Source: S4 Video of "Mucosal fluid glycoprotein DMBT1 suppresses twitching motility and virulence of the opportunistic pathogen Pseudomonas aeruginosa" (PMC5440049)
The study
The authors ask how human tear fluid and saliva, and the glycoprotein DMBT1 purified from human saliva, act on the opportunistic bacterium P. aeruginosa, including its movement and its ability to infect the cornea. DMBT1 is known to clump several other bacterial species.

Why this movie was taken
It is the untreated control of a pair. P. aeruginosa strain PAO1 was kept in PBS (buffer only, no DMBT1) at 37°C for 4 h; the companion movie shows PAO1 with purified DMBT1 at 100 ng/µl. Single unlabelled grey-scale panel with no fluorescent marker; the exact contrast method is not stated for this movie. Filmed with a 40× lens with no delay between frames, covering 10 s; the file has 51 frames (about 0.2 s apart if they span the full 10 s) and a stated frame rate of 10 fps. No scale bar or clock is given.

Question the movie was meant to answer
After 4 h in buffer alone, how are the bacteria arranged relative to one another, and what movement, if any, do they show?

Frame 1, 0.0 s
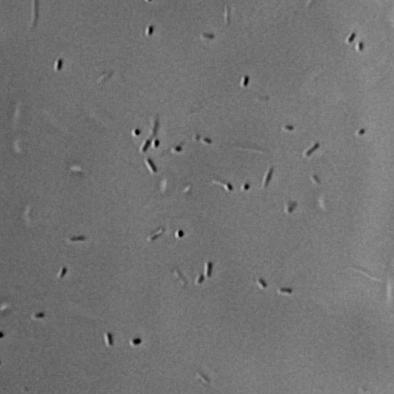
The system is a suspension of *P. aeruginosa* PAO1, rod-shaped bacteria that each normally carry a single polar flagellum and retractable type IV pili, both too thin to see here. In other work, the flagellum, turned by an ion-driven motor, pushes cells through liquid at tens of micrometres per second, while pili drag cells over surfaces far more slowly, so a 10 s film is suited to swimming and could show little twitching. Buffer supplies no carbon source, so any swimming after 4 h must draw on stored energy. This control asks whether the cells stay separate and motile without DMBT1, a glycoprotein that clumps other bacteria.

At this moment the population is mostly dispersed: single rods lie well apart in many orientations, with a few close pairs and one loose group of about four cells near the centre, which may be chance neighbours, recently divided cells or weak contacts. Compact, round profiles are probably rods seen end-on, tilted or tethered by a pole. Pale cells probably lie at other depths, so the bacteria occupy a layer of fluid. Several faint streaks, longer than the sharp rods, could be swimmers smeared during the exposure, but a single frame cannot establish movement.

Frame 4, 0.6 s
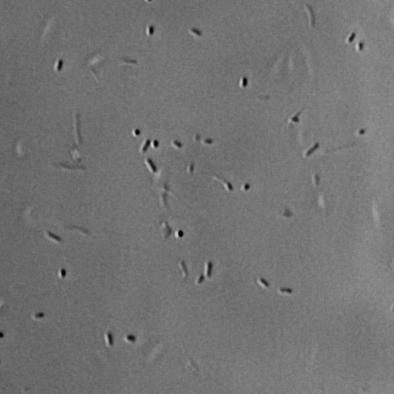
The bacteria are still motile after 4 h in buffer, and they divide into swimmers and cells that stay put. Faint, elongated and often curved smears, some about twice the length of a sharp rod, appear in new places at each sampled moment. That is too fast and too scattered for diffusion or bulk flow, so these cells are probably driven by their flagella on stored energy; with gaps of 0.2 s, most cannot be tracked individually.

Many sharp rods barely shift, presumably held at or near the glass. A few turn or tilt almost in place, including one in the left half that shortens to a compact profile, which supports the tilted or tethered reading. A nearby rod instead advances steadily by roughly one and a half body lengths while turning, perhaps swimming slowly.

The central group was partly coincidental: its faint upper member left within 0.2 s, whereas its sharp neighbours remain. Swimmers pass close to resting cells without visibly accumulating on them.

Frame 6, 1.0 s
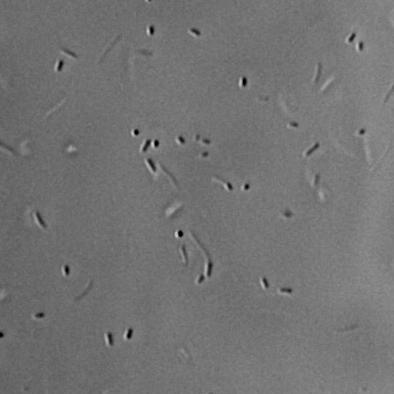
Swimming, pivoting and resting cells coexist, and one swimmer can now probably be followed. A smear left of centre reappears in successive frames along a smooth clockwise arc, covering about two body lengths every 0.2 s. A rotating flagellum and counter-rotating body make bacteria curve near a wall in other work, so this cell is probably swimming close to the glass, although a turn in open fluid could look similar. The slower rod nearby keeps advancing along its own long axis, which supports propulsion over drift.

A resting rod near the bottom swings through roughly a right angle almost in place. Its flagellar motor could be turning a tethered body, but Brownian pivoting is not excluded.

Close approaches remain brief: a faint cell beside the round central profile and a smear overlapping a rod on the right are both gone by 0.8 s. Another smear now reaches a resting pair, but contact cannot be told from passage at a different depth. The pre-existing close groups persist without visible growth.

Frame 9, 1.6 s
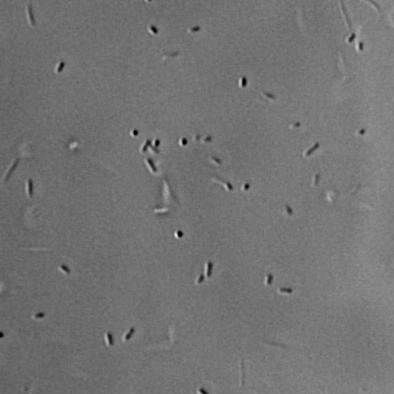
The swimmers mostly pass or leave resting cells, but one has now probably stopped in the loose central group. A cell fills the gap between two resting rods there from 1.2 s and remains through 1.6 s, whereas earlier visitors left within 0.2 s. It may be weakly attached, hindered near the glass or paused during a reversal; so short a stay does not establish clumping.

The opposite happens in the upper left, where a rod swims away from its resting neighbour, so that close pair was only a passing encounter. The smear that reached the resting pair at 1.0 s also continues past, covering over two body lengths every 0.2 s.

These two cells and the slower rod all curve clockwise, supporting wall-influenced swimming; propulsion clearly spans a range of speeds. Several resting cells still pivot in place, so being held does not mean being rigidly attached.

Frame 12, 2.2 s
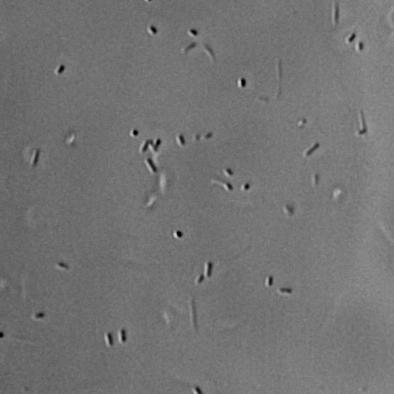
The swimmers keep threading between resting cells without joining them, and the motility spans a wide range of speeds. One fast cell sweeps past the round central cell and the close pair below it, covering roughly three body lengths every 0.2 s. At typical PAO1 lengths that is some tens of micrometres per second, as expected of flagellar swimming. Another passes the resting cell above centre; both paths bend clockwise, as does the slower rod at the left, which advances only about two body lengths in total.

A second slow rod noses toward the pair right of centre, then stalls beside it from 2.0 s, too briefly to establish attachment. The visitor in the central group has become a pale, uncertain profile, so whether it stayed is unclear.

Among the held cells, one round profile right of that group lengthens into a rod, supporting an end-on or tilted cell. The pivoting bottom rod swings parallel to its neighbour, its lower end moving least, consistent with a polar tether; they remain separate.

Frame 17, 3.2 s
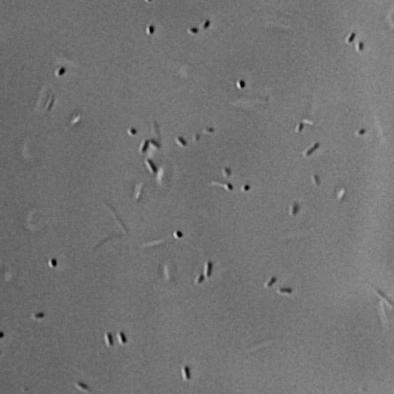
The bacteria keep moving between swimming and being held, and they can stop without a partner. A slow rod entering at the bottom edge advances until about 2.8 s, then stays put with no other resting cell nearby. This looks like an encounter with the glass rather than with another bacterium, although a pause in swimming is possible.

At the lower left, a flat rod turns into a compact, end-on profile close to its original left end, probably tilting up about a held pole. A swimmer passes it near 2.8 s and continues to the round central cell, but tilting had already begun.

Proximity still rarely holds cells. A slow rod near the top brushes under a resting cell, then clears its other side by 3.2 s. The rod that stalled right of centre remains, which allows weak attachment there. In the central group, the right-hand upper rod probably leaves at 3.2 s: a streak runs upward from its place, while the cell that had wedged between the upper rods stays, lying against the left one. That contact was therefore loose.

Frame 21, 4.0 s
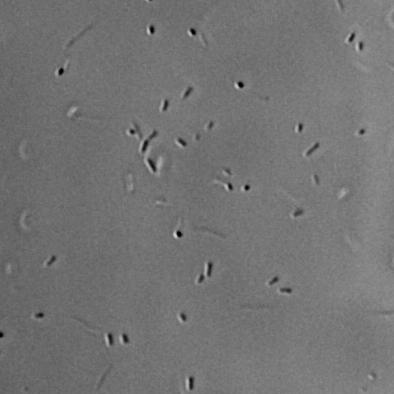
The population keeps exchanging cells between swimming and resting, and one swimmer can now be followed to a halt. A cell left of centre covers about three body lengths every 0.2 s, then slows abruptly and sits below the central pairs by 3.8 s, with no bacterium touching it. Two slower cells settle similarly above the central group, one pivoting as it stays; the other was a rod just above the group at 3.4 s and probably came out of it. The cells may be captured near the glass, or paused: PAO1 also pauses in mid-fluid in other work (PMC4817248). Cell-to-cell adhesion is not needed.

Holding is also reversible. A lone rod near the bottom edge, probably the one that stopped at 2.8 s, slides nearly one body length back toward that edge, favouring a pause. The slow rod near the top had not cleared its neighbour for good: it turns back, lingers alongside, then pales and starts away by 4.0 s.

The upper member remaining in the central group swings steadily counterclockwise through nearly a right angle about its inner end, fitting a polar tether to glass or neighbour. The compact lower-left cell lies flat again.

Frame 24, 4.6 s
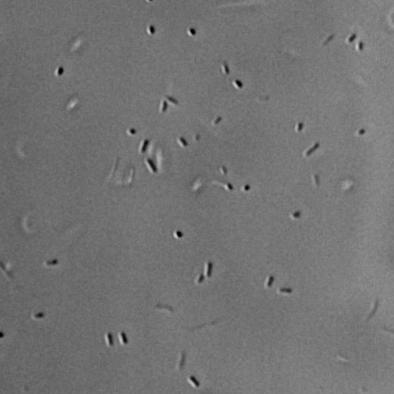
Contacts between bacteria keep forming and breaking under the cells' own propulsion, and an early pause has now ended. The cell that halted below the central pairs creeps at 4.2 s, then swims toward the bottom edge at over one body length every 0.2 s. Its stop was therefore a transient pause or weak surface hold, not lasting attachment.

The central group has shed its swinging upper member: it is faint and turned at 4.2 s and gone by 4.4 s, leaving the core rods and the end-on cell. A smear to their left at 4.4 s may be this cell departing. Its polar tether, if it had one, was reversible.

Conversely, one of the two cells that settled above this group swims into the other by 4.2 s and turns clockwise until they form a V. They remain close at 4.6 s, too briefly to show adhesion. The slow rod near the top did leave its neighbour, and now approaches another resting cell.

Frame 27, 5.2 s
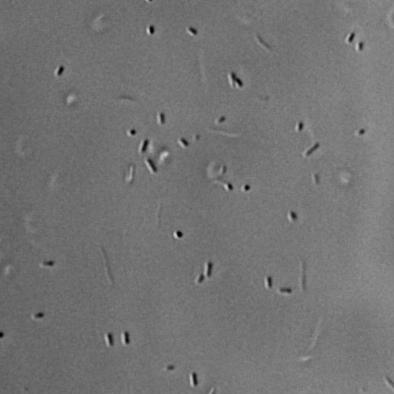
The bacteria undo one contact and make another. The V-shaped pair above the central group separates: one arm starts out at 4.8 s and swims off toward the lower right, probably accounting for the smear passing beneath the next resting cell at 5.2 s. The V lasted under a second, so it was weak contact or mere proximity, not durable clumping. The departing cell's path seems to bend counterclockwise, unlike earlier swimmers; a flagellar reversal could do this, but three positions cannot show it. Its partner blurs into a compact profile at 5.0 s and is probably the sharp rod about one body length lower at 5.2 s, suggesting that it tilted, slipped and settled again.

Meanwhile the slow rod near the top reaches the resting cell it was approaching, lines up end to end by 5.0 s, then lies partly alongside it. Whether this holds is still open. The core of the central group gains no lasting members, and the bottom rod again only pivots.

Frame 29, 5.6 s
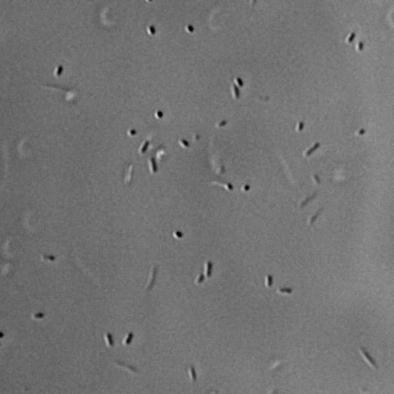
The bacteria keep releasing from resting positions under their own power, and the newest contact proves loose. The slow rod near the top does not lock onto its resting neighbour: it opens into a V at 5.4 s, then slides along it until the two lie nearly end to end at 5.6 s. Gliding past like this suggests weak attachment or mere crowding near the glass.

Right of centre, a solitary resting cell tilts by 5.4 s and is gone from its spot at 5.6 s, probably becoming one of two parallel smears just above it. The other is a swimmer curving up from below, still about two body lengths away when the tilting began, so a collision is unlikely.

The cell that left the earlier V now seems to curve clockwise as it fades, which weakens my suggestion of a flagellar reversal. Several held cells still pivot or turn end-on, including one above the central group, without recruiting neighbours.

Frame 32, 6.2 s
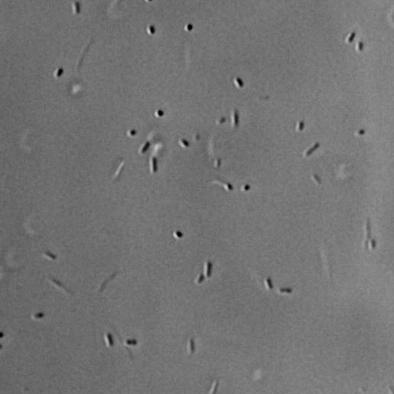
The bacteria keep shedding contacts, and the newest has ended: the slow rod near the top slides free of its resting neighbour, speeding up to about three-quarters of a body length every 0.2 s, and by 6.2 s lies beside the next resting cell below. Acceleration along the rod's own axis points to flagellar thrust overcoming, at most, a weak hold.

Two lone cells show the same engine without a partner. A rod that had swum in from the lower-right edge pauses at 5.6–5.8 s, then backs out along the same line without turning round, as expected when a single polar motor reverses; PAO1 swims by running, reversing and pausing in other work (PMC4817248). The rod that stopped near the bottom edge at 2.8 s now swims off, away from that edge, at roughly two-thirds of a body length every 0.2 s, so its long stop was a pause or weak hold.

The two smears right of centre swim along matching clockwise arcs; by 6.2 s one has probably slowed to a compact profile while the other draws level, so their closeness looks like converging paths. The pivoting bottom rod swings clockwise to lie flat, starting before a swimmer passes beside it.

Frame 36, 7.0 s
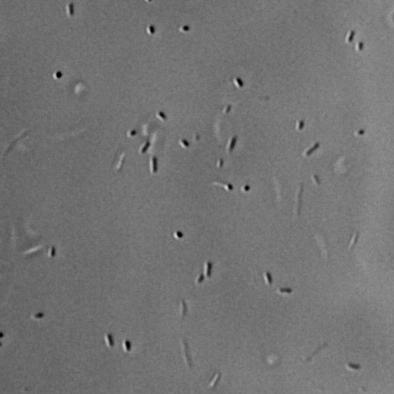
The population still mixes swimming, slow travel and anchored turning, and encounters do not hold cells together. A fast swimmer curves clockwise toward a slow rod advancing the opposite way, the same cell that left the bottom edge; they pass nearly side by side at 6.8 s and are well apart by 7.0 s. Opposed motion in one place excludes shared flow as the driver and supports self-propulsion. Another clockwise swimmer leaves the lower-left cells at about three body lengths every 0.2 s.

The slow rod from the top also slides past the resting cell it had reached. That cell turns and shifts about one body length the other way, but it had already crept in that direction for several seconds, so a nudge from the passing rod is not needed.

The anchored turning now looks more motor-driven: the rod at the top edge makes a steady, roughly half-turn counterclockwise in 0.8 s, while the bottom rod continues clockwise until steep. One-way rotation fits a flagellar motor turning a loosely held body better than random Brownian rocking, though the record is short. The central core and settled pairs gain no lasting members.

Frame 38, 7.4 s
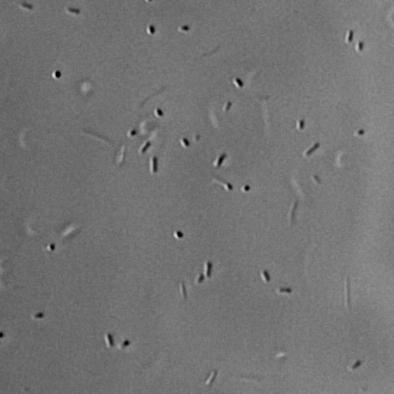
The anchored cells keep turning one way, which strengthens the case for flagellar motors driving loosely held bodies. The rod at the top edge goes from upright to nearly flat, still counterclockwise, at close to its earlier rate. The bottom rod continues clockwise past upright, so bulk flow cannot be spinning both. At the lower right, a cell that has just swum in and stopped turns counterclockwise by roughly 60 degrees as it settles, mostly within 0.2 s, so its turn may belong to the halt rather than to sustained rotation. The cell above the central group rounds up, then lengthens again, so its tilting is reversible.

Encounters remain mostly brief. At the lower left, a swimmer passes directly over or beside a resting rod at 7.2 s and is clear by 7.4 s; the rod tips to a compact profile after the pass, perhaps nudged. Near the centre, a slow rod, probably the one from the top, meets a compact resting cell end to end at 7.2 s. By 7.4 s the two merge into one profile, probably overlapping; whether they stick is still open. The central core gains no lasting member.

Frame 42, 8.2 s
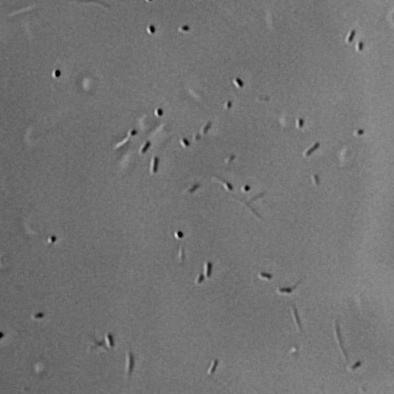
The turning cells now start to let go, the clearest support yet that motors drive their rotation. By 8.0 s the bottom rod has made one full clockwise turn in 3 s beside its neighbour, having swung the other way before 2.8 s; it then shifts along its axis and, by 8.2 s, is probably the long smear swimming toward the bottom edge. Tethered PAO1 motors switch sense every second or so in other work (PMC4817248). The turning rod at the top edge is gone by 7.6 s, when a streak leads away from its place. A working flagellum explains all this: it spins a held body and propels a freed one, so the tethers were weak. The lower-right rod only rocks by about 20 degrees.

The merged pair near the centre also comes apart. A sharp rod slides out by 7.8 s and curves clockwise away while a paler partner stays, so they had overlapped or briefly touched.

New neighbours do appear. A pale cell meets the end-on cell at the left of the central group by 8.2 s, perhaps at another depth. It has crept that way for seconds in the same direction as several other pale cells, at about half a body length per second, so slow drift could have brought it. A pale elongated profile has stayed against one of the pair right of centre throughout.

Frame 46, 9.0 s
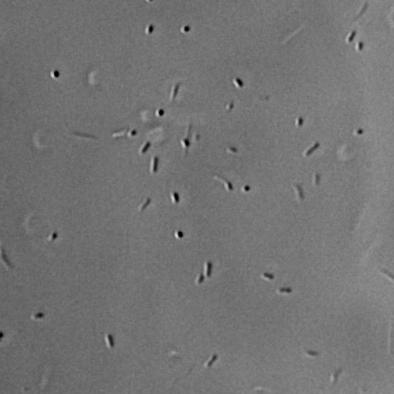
The swimmers keep slowing to rest without needing a partner, and low-speed encounters show how little cells hold one another. The slow rod that left the bottom edge at about 5.6 s noses up to the round central cell, passes along its side by 8.6 s, clears it by 8.8 s and settles more than two body lengths above it, alone. Right of centre, a faster swimmer stops by 8.6 s just over a body length from a small faint rod, then lengthens from a compact profile, probably tilting near the glass or pausing.

A pale swimmer crosses beneath the left core rod of the central group and emerges above it as a rod by 9.0 s, so even passage through the group does not capture it.

The slow rod left of centre swims on alone, its path now bending counterclockwise, so clockwise curving is not universal. The lower-right rod steepens, shifts over a body length and pales, probably releasing as the bottom rod did.

The pale cell stays end to end with the end-on cell at the group's left but swings clockwise until nearly flat. This allows a hinge-like weak contact, though it may lie at another depth and still be drifting.

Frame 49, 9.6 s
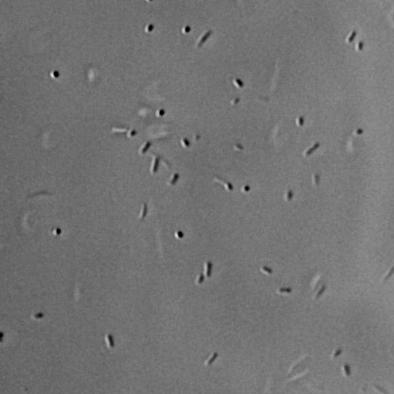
The bacteria end much as they began, dispersed and motile, with self-propelled cells passing through the central group instead of building it. A swimmer enters beneath the pale cell at the left of that group, crosses both core rods at about two body lengths every 0.2 s and is emerging by 9.6 s, curving clockwise. Another, already past the compact cell right of the group, runs over the rod that settled above the round central cell and onward, while that rod creeps just over a body length the opposite way. Opposed motion again excludes shared flow as the driver.

The cell that came out above the central group at 9.0 s swims on toward the top, curving clockwise past a resting cell there.

At the lower right, two slow cells, one probably the released lower-right rod, approach to just over a body length and slow without touching. The pale cell keeps its hinge-like position at the group's left end-on cell, and the close central pairs persist, so weak attachments remain possible. Across nearly 10 s, however, no cluster has grown, and flagellar swimming clearly survives 4 h in buffer.

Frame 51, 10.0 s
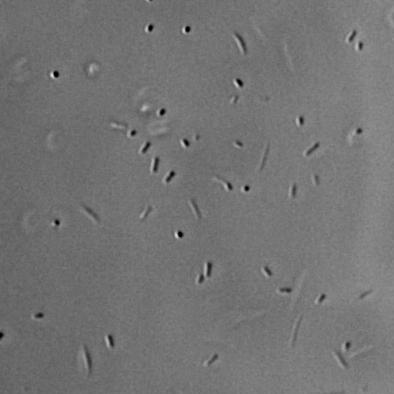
The bacteria finish the 10 s still separate and self-propelled. The swimmer that crossed the central core overlaps the next rod below at 9.8 s and is well beyond it by 10.0 s. That rod shifts only slightly, so neither the core nor its neighbour holds the passing cell.

The two slow cells at the lower right do not pair either: they stay about one body length apart while moving off on diverging headings, and a faster swimmer passes through their vicinity within 0.2 s. Swimmers near the top, left and right edges all curve clockwise, again supporting wall-influenced swimming.

The pale cell at the left of the central group tilts further clockwise about its inner end, so a hinge-like contact remains possible. The close pairs right and below centre also persist.

The control's answer is therefore a mainly dispersed population, with flagellar swimming and reversible holding near the glass. Weak pairing is not excluded, and 10 s cannot assess twitching or slower aggregation.

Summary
*P. aeruginosa* PAO1 cells in buffer behave as separate, self-propelled rods that exchange between free swimming and loose holding, probably at or near the glass. At 0.0 s most lie apart, with a few close pairs and a loose central group. From 0.6 s, swimmers sweep past resting cells, some covering about three body lengths every 0.2 s. That speed, curved paths and opposed motion at 7.0 s and 9.6 s point to flagellar propulsion, presumably on stored energy. Several pale cells also creep in one common direction at about half a body length per second, perhaps a slow drift in the fluid, but this is far too slow to explain the swimmers.

Holding is often brief. One swimmer halts alone by 3.8 s and leaves after 4.2 s. A rod stops near the bottom edge at 2.8 s, swims off from about 5.6 s, passes the round central cell by 8.8 s and settles alone above it. A V-shaped pair lasts under a second before separating from 4.8 s. A slow rod contacts a resting cell near the top at about 5.0 s and slides free by 6.2 s. Some held cells turn steadily around 7 s, and one probably swims off by 8.2 s. At 10.0 s the cells remain dispersed and no cluster has grown, although several close pairs persist.

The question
After 4 h in buffer, the bacteria are mainly single and dispersed, and many swim. Others rest, creep, pivot or tilt in place. The movie answers clearly for arrangement and swimming: 0.0 s and 10.0 s show similar dispersal, while 0.6–2.2 s, 7.0 s and 9.6–10.0 s show active swimming past neighbours. Brief encounters at 4.6–5.2 s and 5.0–6.2 s dissolve without recruiting cells, and swimmers cross the central group at 8.4–9.0 s and 9.4–9.8 s without being captured.

It answers only partly for adhesion and surface movement. Close pairs below centre and at the upper right last throughout, so weak attachment is not excluded. A lower-left cell creeps about three body lengths over the movie, but drift, weak swimming and twitching cannot be separated. Ten seconds cannot assess twitching or slow aggregation, and one field cannot give a motile fraction or DMBT1's effect.

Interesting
1. Some held cells turn, then release. The bottom rod swings counterclockwise before 2.8 s, holds its angle, makes one full clockwise turn from about 5.0 to 8.0 s and probably swims off by 8.2 s; the top-edge rod turns counterclockwise and is gone by 7.6 s. A flagellar motor that can switch sense may be turning a weakly tethered body, as in tethered PAO1 (PMC4817248). Confidence is moderate. High-speed tracking of wild-type, flagellum-less and paralysed-motor (stator-deficient) strains would test this.

2. Most traceable swimmers curve clockwise, but one slow rod bends counterclockwise near 9.0 s. Wall-influenced swimming could explain the majority; the exception may reflect motor reversal or different depth. A lower-right rod does reverse, swimming in by 5.6 s and backing out along its own line by 6.0 s. The clockwise bias is fairly secure in this field, its cause less so. Three-dimensional tracking at measured distances from the glass, with labelled flagella, would separate these.

3. Fast swimmers, slow travellers and cells that stop without a partner coexist. This could reflect uneven energy reserves, surface drag, motor pauses or reversible surface sensing. Confidence in the variation is high, in any cause low. Membrane-potential or ATP reporters combined with tracking, plus pilus mutants and added carbon source, could distinguish them.

